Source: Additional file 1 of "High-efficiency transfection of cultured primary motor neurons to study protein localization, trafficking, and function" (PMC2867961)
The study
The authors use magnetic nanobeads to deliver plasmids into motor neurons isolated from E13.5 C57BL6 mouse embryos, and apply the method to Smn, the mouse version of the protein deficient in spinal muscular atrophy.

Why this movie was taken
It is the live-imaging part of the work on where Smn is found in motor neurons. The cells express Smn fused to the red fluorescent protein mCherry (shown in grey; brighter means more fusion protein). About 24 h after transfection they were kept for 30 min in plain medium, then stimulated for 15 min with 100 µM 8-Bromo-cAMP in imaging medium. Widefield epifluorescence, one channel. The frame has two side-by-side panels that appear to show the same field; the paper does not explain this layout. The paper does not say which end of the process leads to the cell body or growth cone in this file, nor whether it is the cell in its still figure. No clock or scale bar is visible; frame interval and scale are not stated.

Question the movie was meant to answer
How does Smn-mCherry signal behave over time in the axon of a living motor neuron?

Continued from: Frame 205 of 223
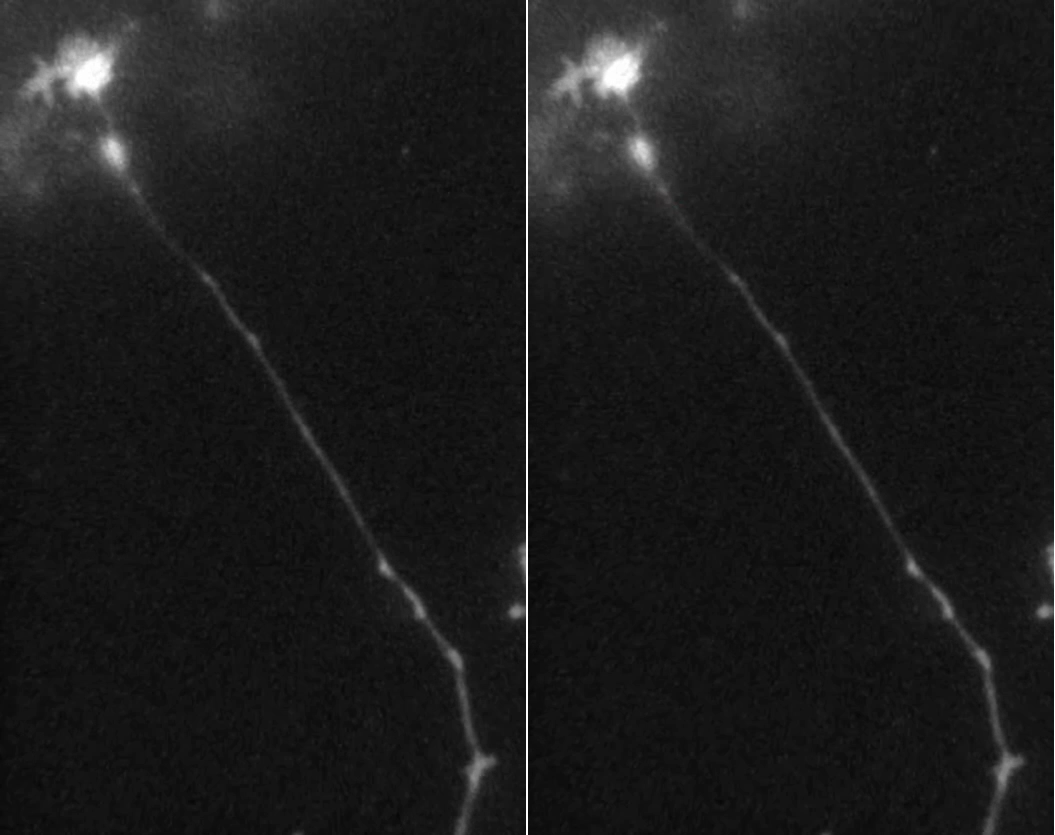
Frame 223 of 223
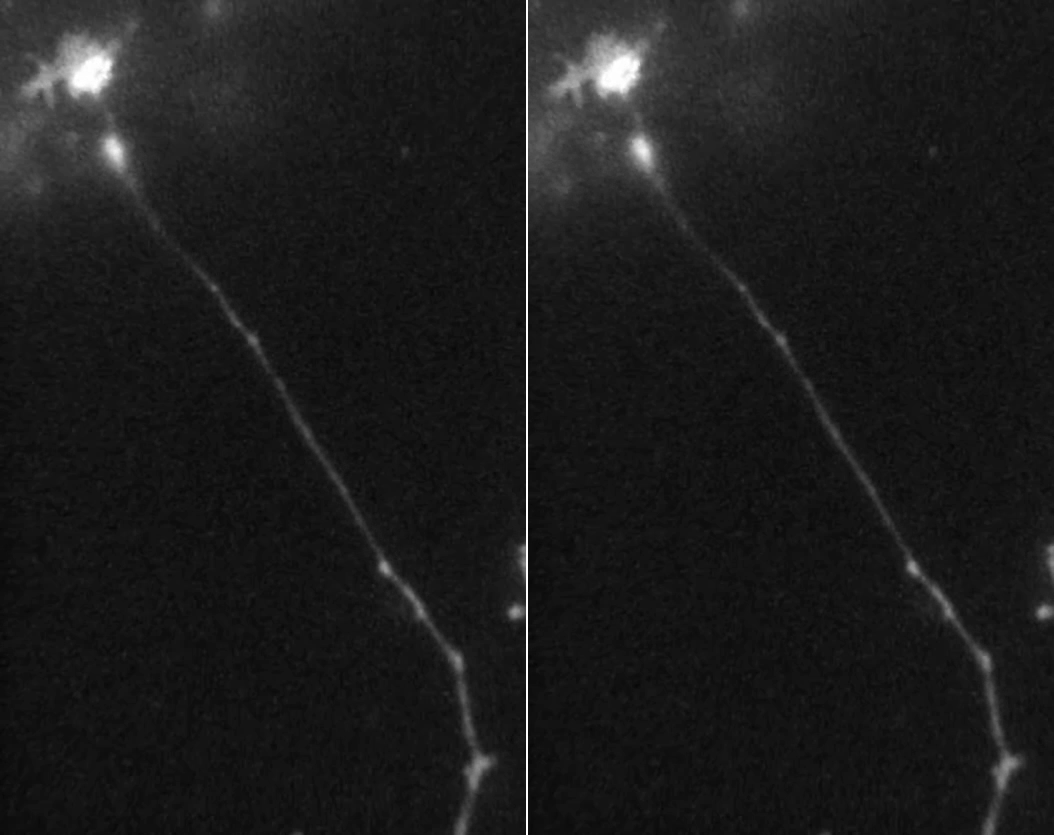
The Smn-mCherry granule makes a last short advance and reaches the near edge of the large oval swelling by about frame 208 to 210, where its signal blends into the swelling's glow and can no longer be followed. This persistent approach makes entry into the swelling the likeliest outcome, but no separate spot emerges and the swelling shows no clear gain. The cargo may instead have stopped at the edge, dispersed, bleached or left focus.

The fainter spot that the granule overtook holds place until about frame 213, then shifts gradually away from the bright mass through the end, while the next swelling stays fixed. This may be a slow backward movement of anchored cargo, or relaxation and bending of the thin shaft that carries the spot with it. It is small, and does not establish retrograde transport.

The mass barely changes further, so its identity and the transport polarity remain unresolved. Overall, this axon holds a diffuse Smn pool, mostly stationary accumulations and one compact granule moving in a persistent, stop-and-go fashion, probably motor-driven. Neither its RNA content nor a cAMP effect is tested here.

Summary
This cultured motor neuron holds Smn-mCherry as a faint pool along its axon, in mostly stationary bright sites, and in one clearly mobile granule. A second, much fainter and more diffuse accumulation moves the same way, more slowly. Probably, motors engage these cargoes intermittently on microtubules while other Smn is anchored or simply fills varicosities. Times are frame numbers because the interval is unknown.

The granule emerges from a swelling by about frame 10, nearly pauses at 19–26, and is midway to the next swelling by 57. It nearly stalls after about 71 and speeds up after 91. It hesitates at the next swelling at 115–121, overlaps it until about 126 and separates by about 133, leaving the swelling about a third dimmer. It meets a fainter spot at 148 and leaves it behind by about 153. It nearly stalls at 172–187, runs to about 196, slows, then advances again and blends into the edge of the large oval swelling by about 208–210. The large mass becomes more compact and its side projections thin. The bright mass may be a growth cone, but transport polarity, cargo delivery and any cAMP effect remain unproven.

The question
The movie answers partly. It shows clearly that Smn-mCherry in a living axon can move as a compact granule with one persistent heading and repeated pauses, while most other signal stays nearly in place. Frames 10–57 show the first runs, 71–91 the slow phase, 115–133 passage through a swelling, 148–153 passage of the fainter spot, and 187–208 the last advance, with a brief slowing. Stationary swellings rule out drift of the whole axon as the explanation.

It does not establish anterograde or retrograde direction, speed in micrometres per second, the motor, RNA content, final destination or response to cAMP. One granule in one axon also cannot show how common this behaviour is. Nor can it show that Smn drives the movement: in zebrafish motor axons, mCherry alone also formed moving granule-like particles, and fluorescence correlation found no active Smn transport [PMC8385639]. An mCherry-only axon would be the needed control.

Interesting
1. The first swelling on the granule's path loses about a third of its Smn signal as the granule passes (compare 84–109 with 139–175) and does not recover, while the fainter spot shows no such loss. Resident Smn may be picked up, dispersed or exchanged for the arriving packet. Confidence is high for the loss, low for cause. Photoconvert the swelling before a granule arrives and see where its Smn goes, with a volume marker to separate varicosities from granules.

2. The fainter spot shifts toward the mass at about 57–74, and moves back from about 213 to the end. This could be tethered cargo pulled by opposing motors, or bending of the thin shaft. Confidence is moderate for the displacement, low for motor activity. Track it against a membrane or microtubule marker, with and without dynein or kinesin inhibition.

3. The much fainter accumulation nearer the mass rests at about 30–80 and moves again from about 85 to 112, close to the granule's own restart, while the fainter spot between them barely shifts. A shared signal or chance could explain this. Confidence is moderate for the movement, low for coordination. Follow many granules per axon before and after 8-Bromo-cAMP.

4. The shaft is thicker and brighter away from the mass, whose outline remodels between frames 1 and 223. Together these lean toward a distal growth cone, but glow and focus complicate this. Confidence is low to moderate. Test with nuclear and actin labels, and EB3 comets for microtubule polarity.

